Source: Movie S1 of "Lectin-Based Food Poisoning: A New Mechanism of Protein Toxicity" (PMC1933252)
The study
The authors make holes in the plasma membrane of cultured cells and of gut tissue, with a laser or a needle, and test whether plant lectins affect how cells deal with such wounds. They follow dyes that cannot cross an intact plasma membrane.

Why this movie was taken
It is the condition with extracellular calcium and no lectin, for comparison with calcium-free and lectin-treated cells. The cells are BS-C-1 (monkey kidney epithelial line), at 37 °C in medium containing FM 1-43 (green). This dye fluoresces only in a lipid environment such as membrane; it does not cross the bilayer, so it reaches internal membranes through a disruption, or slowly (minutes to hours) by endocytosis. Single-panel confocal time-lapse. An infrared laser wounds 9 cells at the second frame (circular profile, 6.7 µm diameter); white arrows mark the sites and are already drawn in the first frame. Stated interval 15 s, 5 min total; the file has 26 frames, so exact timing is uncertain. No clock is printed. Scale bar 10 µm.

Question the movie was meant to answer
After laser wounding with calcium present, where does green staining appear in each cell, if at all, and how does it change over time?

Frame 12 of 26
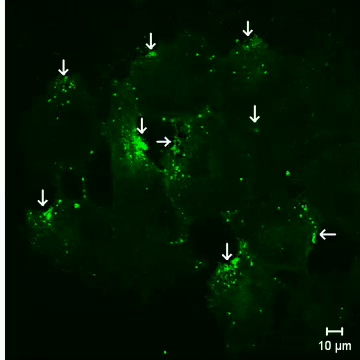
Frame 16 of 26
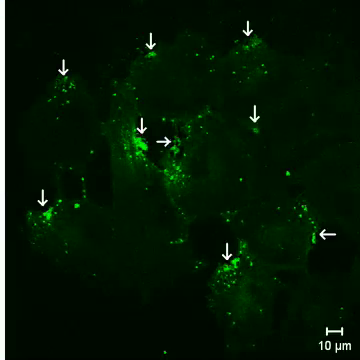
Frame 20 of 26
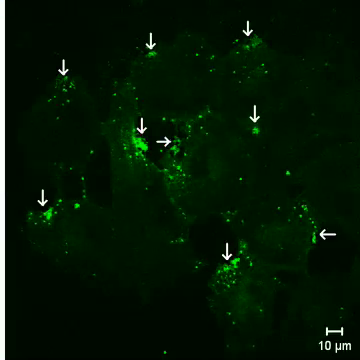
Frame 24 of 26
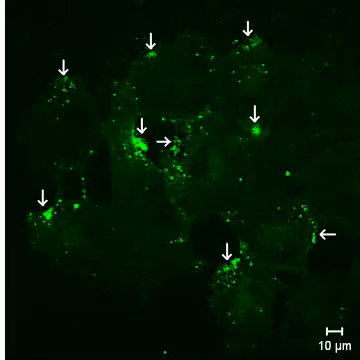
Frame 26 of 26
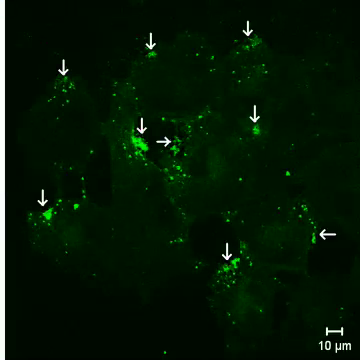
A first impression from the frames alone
Delayed, laser-sized membrane staining in a cell that took up no obvious dye when hit. Frames: no clear staining for several frames after the laser, a barely detectable speck by about frame 8, a faint spot at frame 12, then growth in place to a patch close to the laser profile with a faint halo and a few nearby puncta by frame 24, and slight dimming by frame 26. The other eight sites stain at once and then plateau. Known: FM 1-43 enters through a disruption or slowly by endocytosis. Inference: one candidate is sublethal damage that later opened a tiny leak. Others are a local programme of membrane delivery and endocytosis without a full breach, or a wound in the upper membrane whose stained membrane later sank into focus. If real, it would be a late membrane response to sub-breach injury, different from immediate resealing.

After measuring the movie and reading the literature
One laser target stained late, not at once
Of nine laser targets in one movie, eight took up a membrane dye at once, but one showed nothing measurable for about six frames and then slowly built up a bright patch where the laser had been aimed; one focal plane and one cell cannot say why.

The decisive tests, a z-stack and a second dye added late, do not exist for this movie, so only the staining pattern is established, in 1 of 9 targeted cells.

Cells torn in the presence of calcium normally take up FM 1-43 for seconds and then seal. Eight of nine targets do so, reaching half their maximum by frame 2-3. The ninth, by eye the only one inside the sheet, is unchanged to within about one grey level through frame 7, when the others have long gained 33-65 grey levels. A speck appears at frame 8, a clear spot at frame 12, and a dense patch with halo and puncta by frame 24. It stays in place, grows from about 2 to 4.6 um, lies where the other wounds lie relative to their arrows, and is the strongest late-growing spot in the movie.

Compression freezes this area in frames 2-7. The onset may be earlier than frame 8, but staining like that of the other wounds could not be hidden.

Three measurements weaken a membrane explanation. Reference specks lost a median of up to 44% in brightness and broadened mid-movie, before partly recovering; perinuclear areas of two neighbours also stepped up at frame 8; and no target elsewhere repeats the delay, 0 of 49. The clearest fixed specks were steady and there was no lateral drift, but a small axial change remains possible.

A late, slow leak and a wound first out of focus are therefore about equally likely. The first is favoured because stain at other wounds spreads many um within one or two frames (by eye), so a hole close to the focal plane should have shown earlier. The second is favoured because the other targets are thin edges, where the plane cuts the membrane. Delayed local endocytosis is third; it is reported minutes after focal laser injury (PMC10667805), but after a real breach.

The other movies hardly test interior targets. A barely stained edge target in S5 made no late patch.

The paper says dye entered immediately and all nine cells resealed; Figure 2a shows only means. For this cell, 'immediately' does not fit and resealing is not demonstrated. The nearest paper opened, PMC10667805, does not describe a silent target that stains late in the passages read. The limited searches found no printed case. This is a real, well-located exception of modest interest, with its cause untested.

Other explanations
Wound out of the focal plane, with stained membrane later settling into it, 35%. For: the only interior target of nine; in a later two-photon assay the spot is placed over the membrane edge (PMC4942495); reference specks dim and broaden mid-movie and perinuclear areas brighten. Against: clearest fixed specks steady, centroid fixed, growth very local.
Local exocytosis and endocytosis without a breach, 20%. For: delay and puncta; endocytosis is reported to rise more than 3 min after focal laser injury (PMC10667805). Against: that followed a real breach; here the spot is clear at about 2.5 min if the stated 15 s interval holds, sooner if shorter; one dense patch.
Other (settled debris, photoproduct, spill from a neighbour), 10%. For: a neighbour's perinuclear area gains +15 over the same frames and from the same frame 8. Against: exact match to the target; a photoproduct should appear at once; the neighbour's signal is diffuse and much weaker.
Compression creating the spot: rejected; it can only blur the onset.

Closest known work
Nearest opened: PMC10667805 (passages): focal laser injury in C2C12 cells first inhibits endocytosis, then a delayed rise comes after more than 3 min. Same: late membrane traffic after a focal laser hit. Left as new: an aimed site with no early dye at all that later forms a local patch; not in the passages read.
PMC1933252 (opened): same movie; reports only immediate entry and rapid stop.
PMC4942495 (opened, passages): same kind of FM 1-43 two-photon assay, aimed at the membrane edge; no late-onset cell in the passages read.
PMC6281678 (opened, passages): near-infrared light raises FM 4-64 membrane fluorescence in the lit area while it is on; not minutes after a brief hit.
PMC3776555 (opened, passages): caveola-like vesicle hot spots beside mechanical wounds, by electron microscopy.
PMC7226253 (opened, passages): dye enters at the wound and a membrane plug forms; Dictyostelium.
PMC12663178 (not opened, search result only): dye uptake rate after cavitation depends on distance; bacteria.

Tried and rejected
Rejected: lateral drift, saturation in the patch, compression making the spot, chance position (strongest late-growing spot and on target). Not rejected: a small axial change. Looked for repeats: none; a candidate under the S5 scale bar first stains at frame 3, and the late curve measured there came from the scale-bar lettering. Ten literature searches, of titles and abstracts only, gave no match (37 are the ones run; nine in all).

